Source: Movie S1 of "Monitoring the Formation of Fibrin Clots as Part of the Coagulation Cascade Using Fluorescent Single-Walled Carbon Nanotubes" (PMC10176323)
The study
The authors use near-infrared (NIR) fluorescent single-walled carbon nanotubes, coated with DPPE–PEG, a coating that binds fibrinogen, and test whether they can be used to follow the last steps of blood coagulation, in which the enzyme thrombin converts fibrinogen to fibrin. The system is cell-free.

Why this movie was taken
It is the microfluidic-channel experiment, with flow; other movies use a still droplet on a slide. A mixture of 4 mg/L nanotubes and 2 mg/mL fibrinogen was put in a channel slide, and 20 µl of 0.1 mg/mL thrombin was added to the inlet during filming. The methods put the addition 13 s into imaging; the figure sets it as time zero, so its place on the printed clock is not certain. Single greyscale panel: bright signal is nanotube NIR emission (730 nm excitation, light above 900 nm collected, 100× objective). Frames 200 ms apart, 50 ms exposure; printed clock 0.0 to 119.6 s. Scale bar 10 µm.

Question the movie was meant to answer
How is the nanotube fluorescence distributed in the channel over time, and does this change when thrombin is added under flow?

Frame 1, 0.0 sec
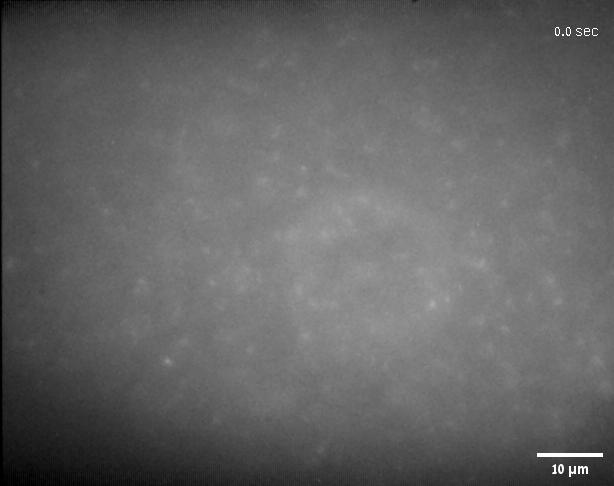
This is the final step of clotting rebuilt without cells or platelets: soluble fibrinogen, nanotubes whose DPPE–PEG coat binds it, and thrombin to be added. Fibrinogen is a long, symmetrical protein that stays dissolved because short fibrinopeptides cover its binding knobs. Thrombin is known to clip these off, so that the knobs fit into holes on neighbouring molecules. The resulting fibrin monomers line up half-staggered into protofibrils, which bundle and branch into a gel. Only nanotube emission is seen here, so the protein is followed indirectly through the tubes it carries. The experiment asks whether fibrin forming under flow gathers and immobilises those tubes, or whether the flow simply carries them along.

For now the mixture looks like a dispersed fluid, with no sign of a fibrin network: faint specks, probably single nanotubes or small clusters near focus, are scattered through a haze from tubes above and below the focal plane. No strands or large aggregates link them. The dimmer margins probably reflect uneven illumination rather than fewer nanotubes. This fits fibrinogen before conversion, although the timing of thrombin addition on this clock is uncertain, and fibrin without bound tubes would be invisible. One frame cannot show whether the tubes are diffusing, flowing or stuck to the glass.

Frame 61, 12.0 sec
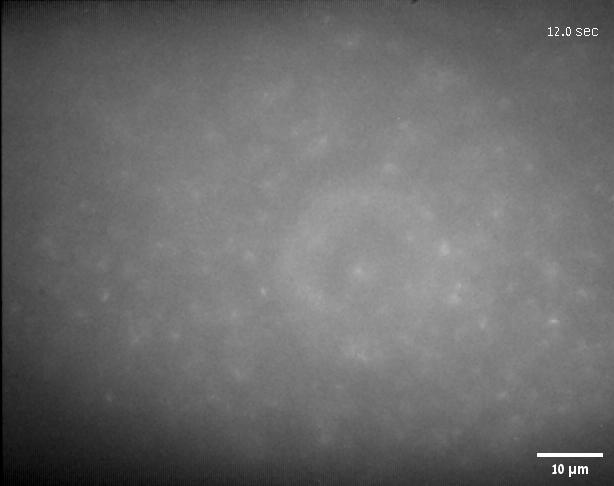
The nanotubes are still freely mobile, so nothing in view suggests that fibrin has yet captured them. The speck pattern keeps little resemblance to itself after 0.4 s and almost none after two seconds, and I cannot see any bright speck held in place, which answers the earlier question: most tubes are not stuck to the glass. They also do not merge into strands or growing clumps.

Two motions mix here. The pattern as a whole drifts steadily along one axis at about 2 µm/s, so the liquid is already creeping through the channel. That drift alone would only slide the pattern along, so the rapid loss of likeness probably comes from Brownian motion: a micrometre-long tube in water is expected to diffuse a few micrometres in two seconds, enough to leave the thin focal plane while others enter. The broad, faint ring stays in place while the specks change, so it is probably optical rather than a clot.

This serves as a baseline of dispersed tubes, probably before thrombin reaches the field, though the uncertain clock leaves open early, invisible cleavage of fibrinogen.

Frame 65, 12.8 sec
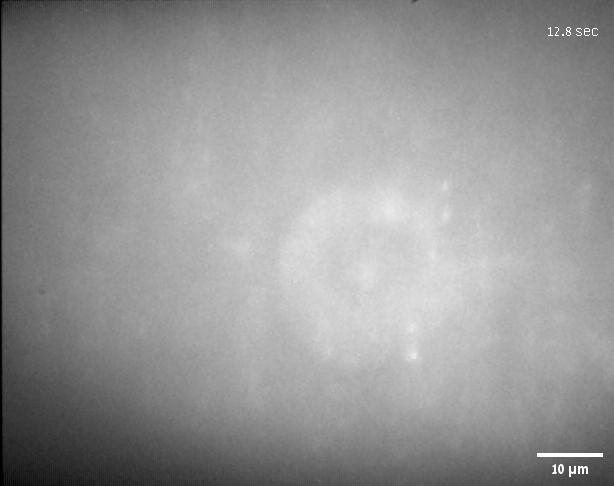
The nanotubes have been abruptly set moving together, most likely because adding thrombin at the inlet pushed liquid through the channel. Dispersed specks are still visible at 12.2 s, but by 12.4 s most have dissolved into a brighter haze, and by 12.6 s faint parallel streaks run along one axis. At 12.8 s two pairs of spots share that axis and a spacing of about 4 µm, as if single tubes or clusters were jolted within one 50 ms exposure. That would mean about 80 µm/s, and the whole speck pattern shifts about 9 µm from 12.6 to 12.8 s, so speeds of roughly 50–80 µm/s are likely, far beyond diffusion or the earlier slow drift.

The timing fits the stated 13 s addition and makes the earlier frames a likely pre-thrombin baseline. Smearing hides the specks but cannot add light, so the brighter haze probably means more tubes in the light path or a focus shift. Emission rises about 40% within 0.6 s, and all parts of the field rise in the same proportion with no front, which makes fibrin assembly an unlikely cause: thrombin must first arrive, cleave fibrinogen and let monomers polymerise. No strands are visible.

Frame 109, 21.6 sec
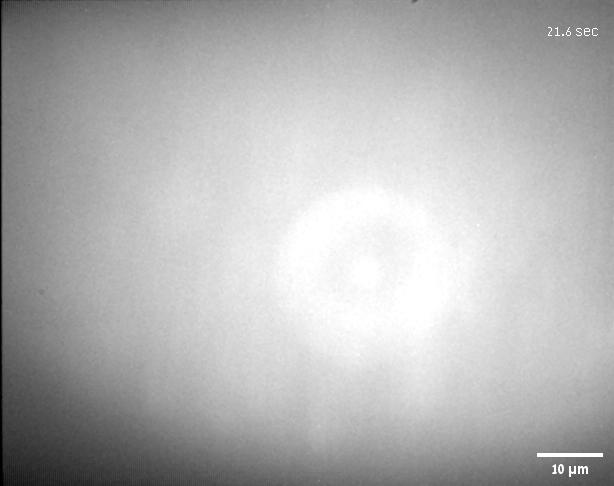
Liquid now runs steadily through the channel and carries the nanotubes with it, so fibrin has not visibly immobilised them. The flow never stops: the speck pattern moves along one axis at about 50 µm/s near 13 s, settles to about 23 µm/s from 14 to 18 s and eases to about 16 µm/s by 21 s. At the slower speeds tubes appear as compact specks. Brief surges interrupt this, one above 50 µm/s that smears them into streaks at 18.6 s, a smaller one at 20.6 s, and one at 21.6 s that turns them all to haze. Motion sustained in one direction makes a stage jolt unlikely. Some patches look denser at 20.2 s, but none persists as a clump or strand.

After the sharp step at 12.4–12.8 s, emission climbs slowly, by about 16% up to 21.4 s, with only a small last rise at 21.6 s. Tube-free thrombin solution should dilute the mixture, so the flow has probably brought more tubes into the light path, or focus is drifting. Fibrinogen is known to dim tubes with this coating by 80% or more (PMC4729864), so loosened binding could contribute, but brightness alone cannot show conversion to fibrin. The ring brightens in place while tubes move past, supporting an optical origin.

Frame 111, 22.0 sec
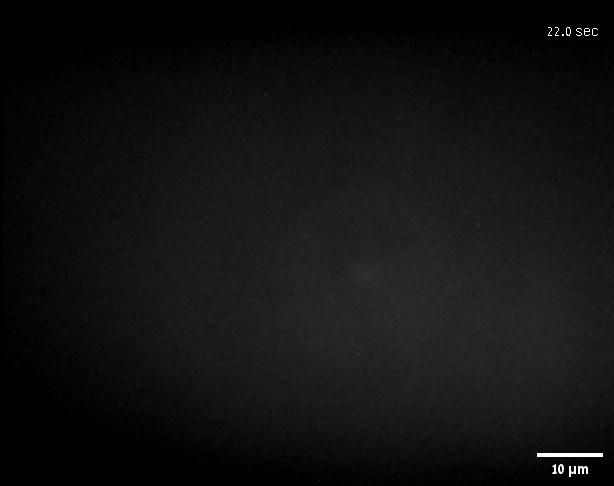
The channel has abruptly lost most of its nanotube emission, most likely because flow replaced tube-rich liquid with tube-poor liquid, probably part of the added thrombin solution. The haze is brightest at 21.6 s, falls by about 30% at 21.8 s and is down to about a tenth at 22.0 s. The first loss is uneven: relative to the local haze it is about three times deeper at the upstream side than at the far downstream corner, as expected if depleted liquid sweeps in from upstream. Clearing a field about 75 µm long along the flow in 0.4 s needs about 200 µm/s, plausible in a surge fast enough to smear every speck but far beyond diffusion.

That gradient argues against a lamp or focus change, which should dim the field evenly, as the earlier brightening was even. A passing bubble remains possible because no sharp boundary is resolved. Nanotubes are known to resist bleaching, and quenching by protein would first need rapid mixing. Fibrin may be holding tubes elsewhere in the channel, but no clot or strand appears here, so darkness alone does not show conversion. The ring fades with the haze while a faint central spot stays put, again as expected for an optical pattern.

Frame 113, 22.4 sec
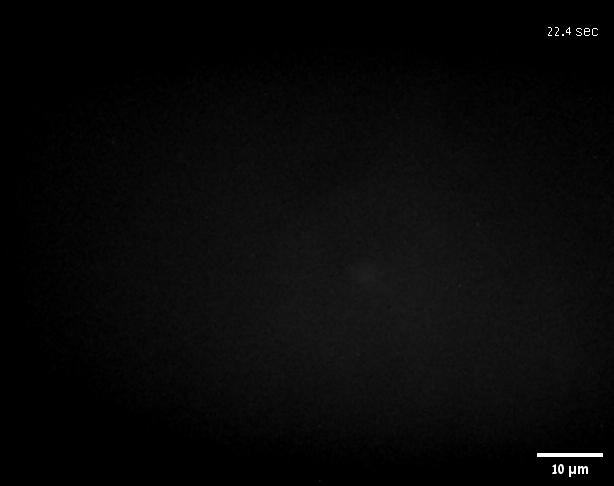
The channel keeps losing nanotube emission, but more slowly: the remaining haze dims again by 22.2 s and only a little more by 22.4 s. A fast drop with a slowing tail is what washout would produce, because laminar flow replaces the middle of a channel first and clears the slow layers along the walls last. The tubes left in view are then probably too few or too far from focus to resolve. If this liquid is thrombin solution, little fibrinogen would remain here to convert, and any fibrin would form where the two liquids mix.

A few very faint points hold their positions across all three frames, but they do not show tubes stuck to the glass or held by fibrin. They are single sharp points that have sat in the same places, with the same added brightness, since before the thrombin push, so they belong to the camera. Without them there is no sign of retained tubes: no speck, strand or clump shows that fibrin has captured any here.

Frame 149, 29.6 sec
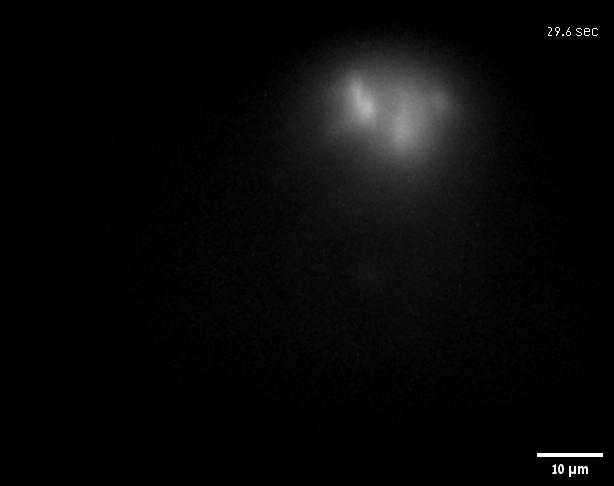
Nanotubes are now concentrated in clumps instead of dispersed, the first sign in this movie that fits fibrin gathering them. The haze keeps fading until about 27 s. A round, defocused body about 14 µm across then enters from the upstream edge at 27.4 s, crosses at about 35 µm/s and dims out near the downstream side by 29.0 s. A separate, much brighter, lumpy mass about 17 µm wide enters at 29.2 s and lies in the upstream part of the field at 29.6 s, with dark liquid around it. Both are carried in rather than assembled here, where almost no tubes were left.

Thrombin at high dose is known to form fibrin within seconds, so fragments could have formed upstream about 16 s after the likely addition, trapping tubes bound to fibrinogen. That would also help explain the earlier darkness as depletion. Tubes clumping without fibrin, or clumps dislodged from a wall, remain possible. The bright mass shows that illumination is working now, which further weakens lost illumination as the cause of the darkness.

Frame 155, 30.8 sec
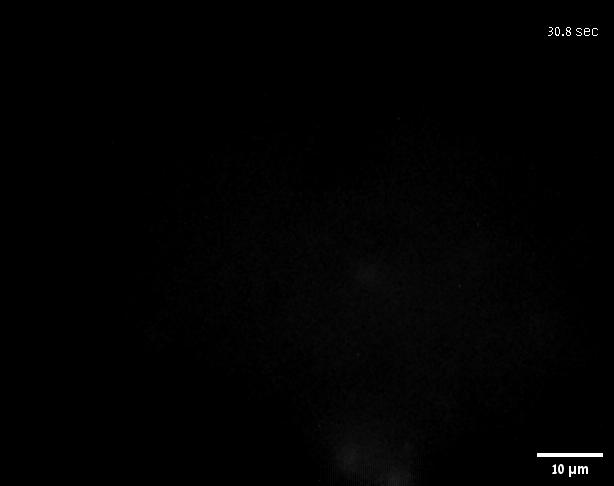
The flow is carrying an already formed clump of nanotubes past, as its entry from upstream implied. The mass crosses about 50 µm in 1.2 s, roughly 42 µm/s, at a pace that looks steady: its step is about half-length between 30.0 and 30.2 s, but every third step in this recording is shorter, even for freely diffusing tubes before thrombin, so that is uneven frame timing rather than a change in flow.

Its two main lobes stay about 8 µm apart as they travel, so something holds them together against the flow. A crosslinked fibrin fragment loaded with tubes would do this, and fibrin is known to be elastic, but a tube aggregate without fibrin could too. One lobe sharpens into a wedge while the other dims, probably because the clump tilts or shifts through focus.

By 30.8 s only faint lobes remain at the field edge, most likely because weaker edge illumination excites them less. The clump is not anchored in this field, and the liquid behind it stays nearly empty of tubes, as depletion into clumps or washout would predict.

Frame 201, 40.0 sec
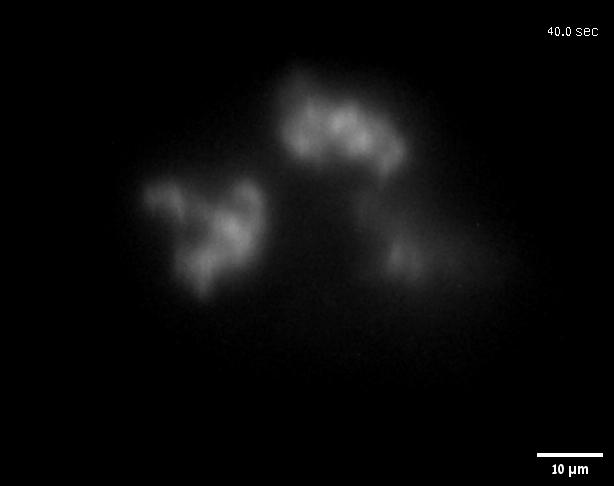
Nanotubes now reach this field packed into several large aggregates, which strengthens the case that fibrin is gathering them into fragments carried by the flow. Before that the liquid is almost empty of free tubes, but it is not idle: faint hollow discs at 31.2–32 s and 37.2–39 s, and broad glows at 33.4–34.8 s and 35.8–37.2 s, cross the field in the flow direction, as clumps passing above or below focus would. From 39.0 s two irregular, lobed masses, each about 19 µm across, and a fainter one at another depth enter from the upstream edge one after another. By 40.0 s they span roughly 55 µm.

The masses are therefore transported in already formed, not assembled here or anchored. Their knobbly outlines and dark indentations would suit pieces of fibrin gel loaded unevenly with tubes, but individual fibres are not resolved and aggregation without fibrin is still possible. The masses may be separate fragments or one larger clot joined by fibrin that carries few tubes. The surrounding liquid is still dark, consistent with depletion or washout.

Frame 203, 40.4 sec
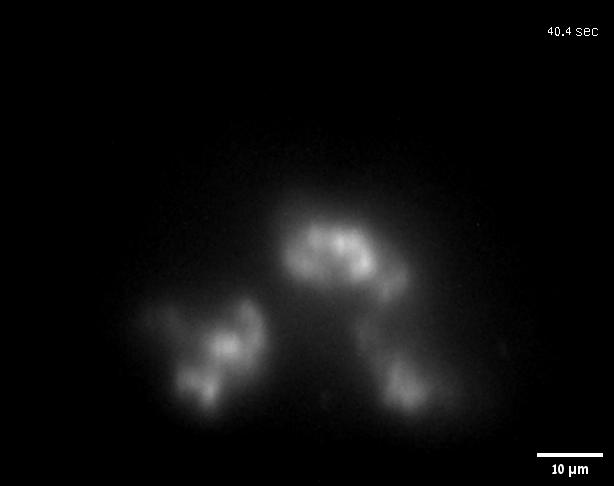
The flow keeps carrying the whole group of aggregates along. All three advance about 18–19 µm between 40.0 and 40.4 s, and over the whole passage they average just under 40 µm/s, much like the clump at about 30 s, at a steady pace.

Their arrangement is nearly preserved, and a faint arm of nanotube signal becomes clearer between the trailing mass and its fainter neighbour. Together these favour one larger clot whose dense patches are joined by sparsely labelled fibrin. Separate fragments could also keep formation briefly if they ride at similar depths.

The outer lobe of one leading mass fades while the fainter mass brightens, probably because the body tilts through focus; uneven illumination may add to this, so neither shows tubes being lost or gained. A faint streak about 3 µm long at 40.2 s is probably a free tube or small cluster blurred by flow, suggesting that capture or washout is incomplete.

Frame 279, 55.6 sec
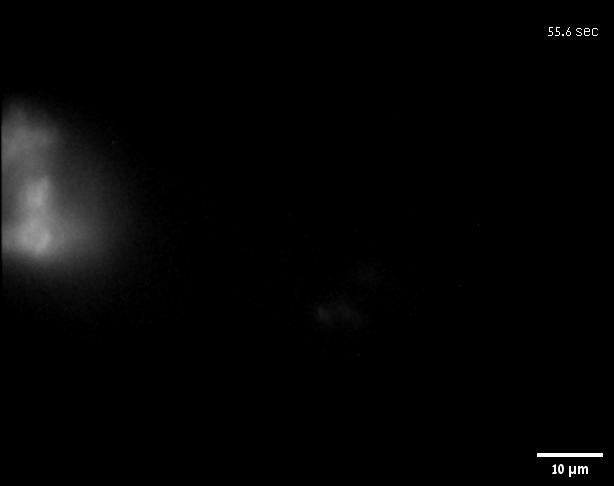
The channel is now carrying nanotubes past as a succession of clumps with almost tube-free liquid between them, so their gathering into aggregates is sustained rather than a single event. The large group leaves at about 41.4 s, and a clump of two parallel bands follows at once and leaves by 43.0 s. A two-part clump about 17 µm long crosses from 44.2 to 47.0 s, a bright clump with two fainter companions from 47.2 to 49.8 s, three smaller pieces at different depths between about 50.8 and 54 s, and a mass at least 23 µm long enters at the field edge at 53.6 s. Most enter from upstream and leave downstream in turn, so these are different objects. They slow overall, from about 40 µm/s at 42 s to 25–30 µm/s at 45–52 s and about 17 µm/s at 55 s, as a subsiding inlet push would explain.

Fibrin fragments torn from clot upstream would explain the varied sizes and scarcity of free tubes, though fibrin-free aggregation remains possible. The two parallel bars in the 48 s clump keep their shape and spacing while it travels, and one exposure blurs only about 1.5 µm, so they are real tube-rich patches, though not proof of fibres. The edge mass is bright where illumination seemed weak, suggesting heavy tube loading. No clump visibly anchors here.

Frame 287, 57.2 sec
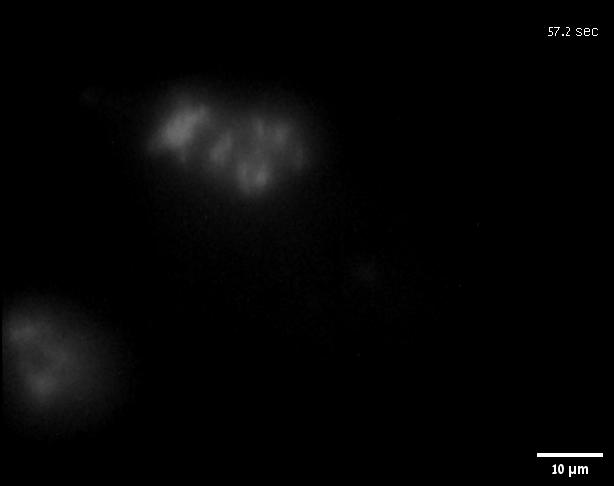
The channel keeps delivering formed nanotube clumps, and a new one about 24 µm long enters here between 56.2 and 56.6 s. It holds its arrangement of bright, oblique patches and darker gaps while crossing the field, so the patches are mechanically joined, as in a fibrin fragment unevenly loaded with tubes. At this pace one exposure blurs only about 1 µm, and the largest patch slants across the direction of travel, so this pattern is real structure, though individual fibres are not resolved.

The edge mass, a small faint clump and the newcomer all move together at roughly 17–21 µm/s and at a steady pace. Shared flow therefore carries them, now at about half the speed seen at 40 s, so the inlet-driven flow is running down. The edge mass is slow enough to have stayed in view since 53.6 s.

The edge mass brightens, then fades to a blurred, two-lobed glow, probably by tilting or leaving focus rather than losing tubes. Nothing anchors here.

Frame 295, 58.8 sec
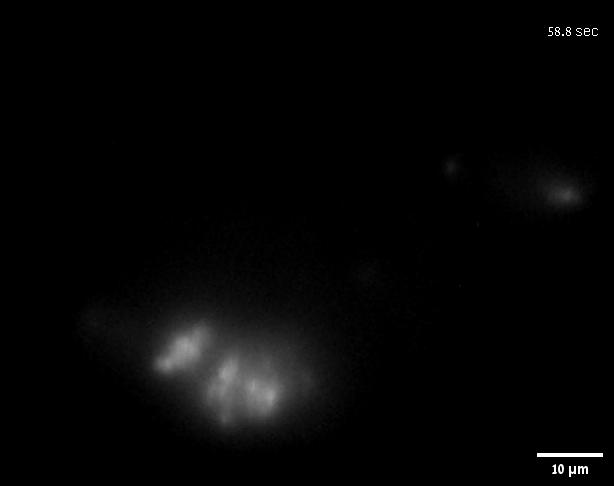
The channel flow carries a cohesive nanotube-loaded clump onward, as expected for a fragment of fibrin gel. The clump travels about 33 µm in 1.6 s (roughly 20 µm/s) and keeps its oblique patches in order, their spacing changing by only 1–2 µm. Its far patches blur while the middle one lengthens, so it probably tilts slightly. A faint spot trailing about 15 µm from the brightest patch keeps its offset, perhaps tethered by sparsely labelled fibrin, though shared flow would do the same.

The earlier edge mass has gone by 57.8 s, and two smaller bodies enter. The tiny one nearly matches the large clump's speed, but the brighter one moves at about three-quarters of it. That one is therefore not rigidly joined to the clump and probably rides a slower layer nearer a wall.

The clump's pace is otherwise steady, so no pulse of flow reaches it here, and nothing in view holds it back against a wall.

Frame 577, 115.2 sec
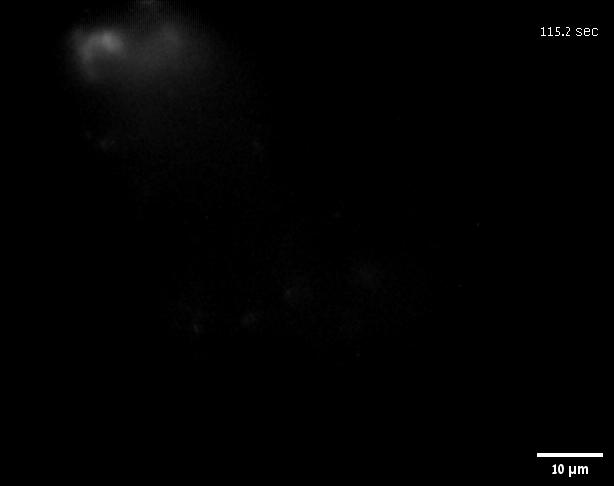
The delivery of nanotube clumps has run down, paused, and now resumed, about 100 s after the likely thrombin addition. The large clump of 58.8 s leaves by about 59.8 s. The brighter small body follows more and more slowly, from about 14 to 7 µm/s, and leaves at 63.4 s. For the next 50 s the field is almost dark: a few faint specks and dim, defocused bodies drift through, one compact speck at only about 5.5 µm/s from 91 to 97 s. The slowing points to an inlet push that has spent itself, so the gap may mean that clumps were no longer being carried here rather than that none remained.

At 115.0 s a mass at least 20 µm wide enters from the upstream edge, with a hooked lobe about 7 µm across beside a blurred one. A fibrin fragment folded or tilted through focus would look like this, but so could a fibrin-free aggregate. Faint specks ahead of it move in the flow direction, about 14 µm over the preceding 0.8 s, so they are free tubes or small clusters and the liquid is moving faster again. The original haze of tubes has not returned, so washout or capture has lasted, and no labelled gel fills this field. The central spot and the sharp pinpoints have not moved since before thrombin, so they are optical and camera patterns, not stuck tubes.

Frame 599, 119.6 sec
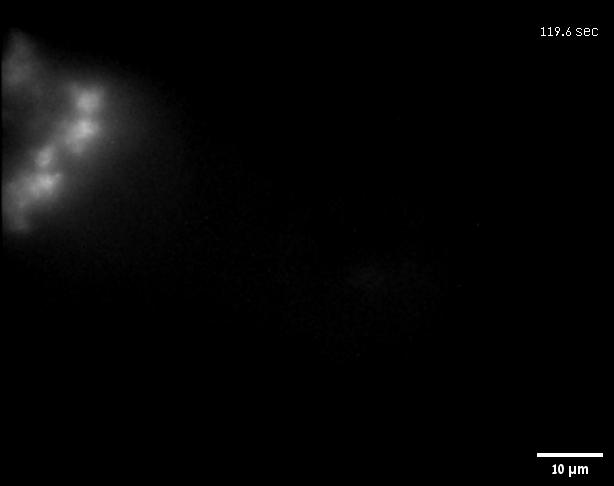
The clump seen at 115.2 s is still drifting, and it now slows sharply: its patches move at about 11 µm/s near 116 s, 7 µm/s by 116.6 s and only about 2 µm/s by 119 s. It is first carried further into view as a chain of dense nanotube patches about 23 µm long beside a dimmer mass. As it slows, its path veers from along the flow to across it, so by the end it is creeping sideways and partly out of view. The chain turns by roughly 20° and the dimmer mass stays beside it, favouring one cohesive body. A tube-loaded fibrin fragment would do this, though fibrin-free aggregation remains possible.

Subsiding flow probably explains the slowing, since faint specks ahead of the clump also moved at only about 11 µm/s early on, matching it. A drag or tether at a wall could also turn the clump, but it has not stopped. Its brightening up to about 118 s probably reflects better focus rather than new binding. The moving specks confirm residual tubes or clusters that are not captured.

The movie thus ends with dispersed emission replaced by mobile clumps in dark liquid, consistent with fibrin capture but not proof of it.

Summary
Thrombin is known to clip fibrinopeptides from fibrinogen, letting the monomers polymerise into fibrin. Nanotubes that bind fibrinogen through their DPPE–PEG coat should then be trapped in the gel. Until about 12.2 s the tubes are dispersed and mobile, with a slow drift of about 2 µm/s. At 12.4–12.8 s they streak together along one axis as the haze brightens evenly by about 40%, probably because thrombin addition pushed the liquid. Flow then continues without a stop, at about 50 falling to 16 µm/s with brief surges. Emission peaks at 21.6 s, then falls to about a tenth by 22.0 s, fading first on the upstream side, most likely through washout, though depletion upstream could contribute. From 27.4 s, tubes are carried in as clumps in dark liquid. These cross the field at about 40 µm/s near 30 and 40 s and about 20 µm/s at 56–59 s, keeping their internal arrangement. Clumps stop arriving by 63.4 s, and the field is nearly dark for some 50 s until a last clump enters at 115.0 s and slows from about 11 to 2 µm/s. Clumps seen entering from upstream formed elsewhere, plausibly as fibrin fragments carrying bound tubes, but fibrin itself is never seen.

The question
The movie answers the distribution question clearly, but its cause only partly. Fluorescence changes from scattered specks and haze (0.0–12.2 s) to an almost dark field (22.0 s), then to mobile clumps separated by tube-poor liquid (27.4–63.4 s and 115–119.6 s). The change follows the likely 13 s addition, but the uncertain clock and the injected flow prevent attribution to thrombin from timing alone. Clumping fits fibrin capture; washout explains darkness but not cohesive clumps. In four of the paper's still-droplet movies the tubes stay as scattered specks in haze for ten minutes, without a dark field or large clumps, so flow probably matters for both, although the conditions of each droplet are not known to me. A buffer injection without thrombin is needed, because this movie cannot exclude fibrin-free aggregation or clumps dislodged from a wall. No clump visibly anchors, and local gel formation is not seen.

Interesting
1. Tubes occupy dense patches with dark gaps, yet the patches travel together (56.6–58.8 s) and turn together at the end. Sparsely labelled fibrin may join them, or tubes may have clustered before capture. Cohesion is fairly sure; fibrin as the link is a guess. Test: co-image fluorescent fibrinogen, then add plasmin to see whether the patches separate.

2. Clumps pass repeatedly without sticking, like small emboli, and their supply and speed fall together. Weak adhesion to the channel or flow breaking a clot upstream could explain the passing, and a spent inlet push the decline. Transport is sure, its origin is not. Test: image from inlet to outlet at controlled flow rates, with fibrinogen-coated and passivated walls.

3. Emission jumps at 12.4–12.8 s, climbs slowly to 21.6 s and falls within 0.4 s, several seconds before the first clump is seen. The jump is even across the field, while the fall starts upstream, so they probably differ in cause: more tubes in the light path or a focus shift for the first, incoming tube-poor liquid for the second. Fibrinogen dims these tubes strongly (PMC4729864), so a change in binding could add to the rise, but this is less likely. Confidence is low for the rise and moderate for the fall. Test: add an inert tracer dye to the thrombin, track focus, and compare buffer and thrombin-inhibitor controls.

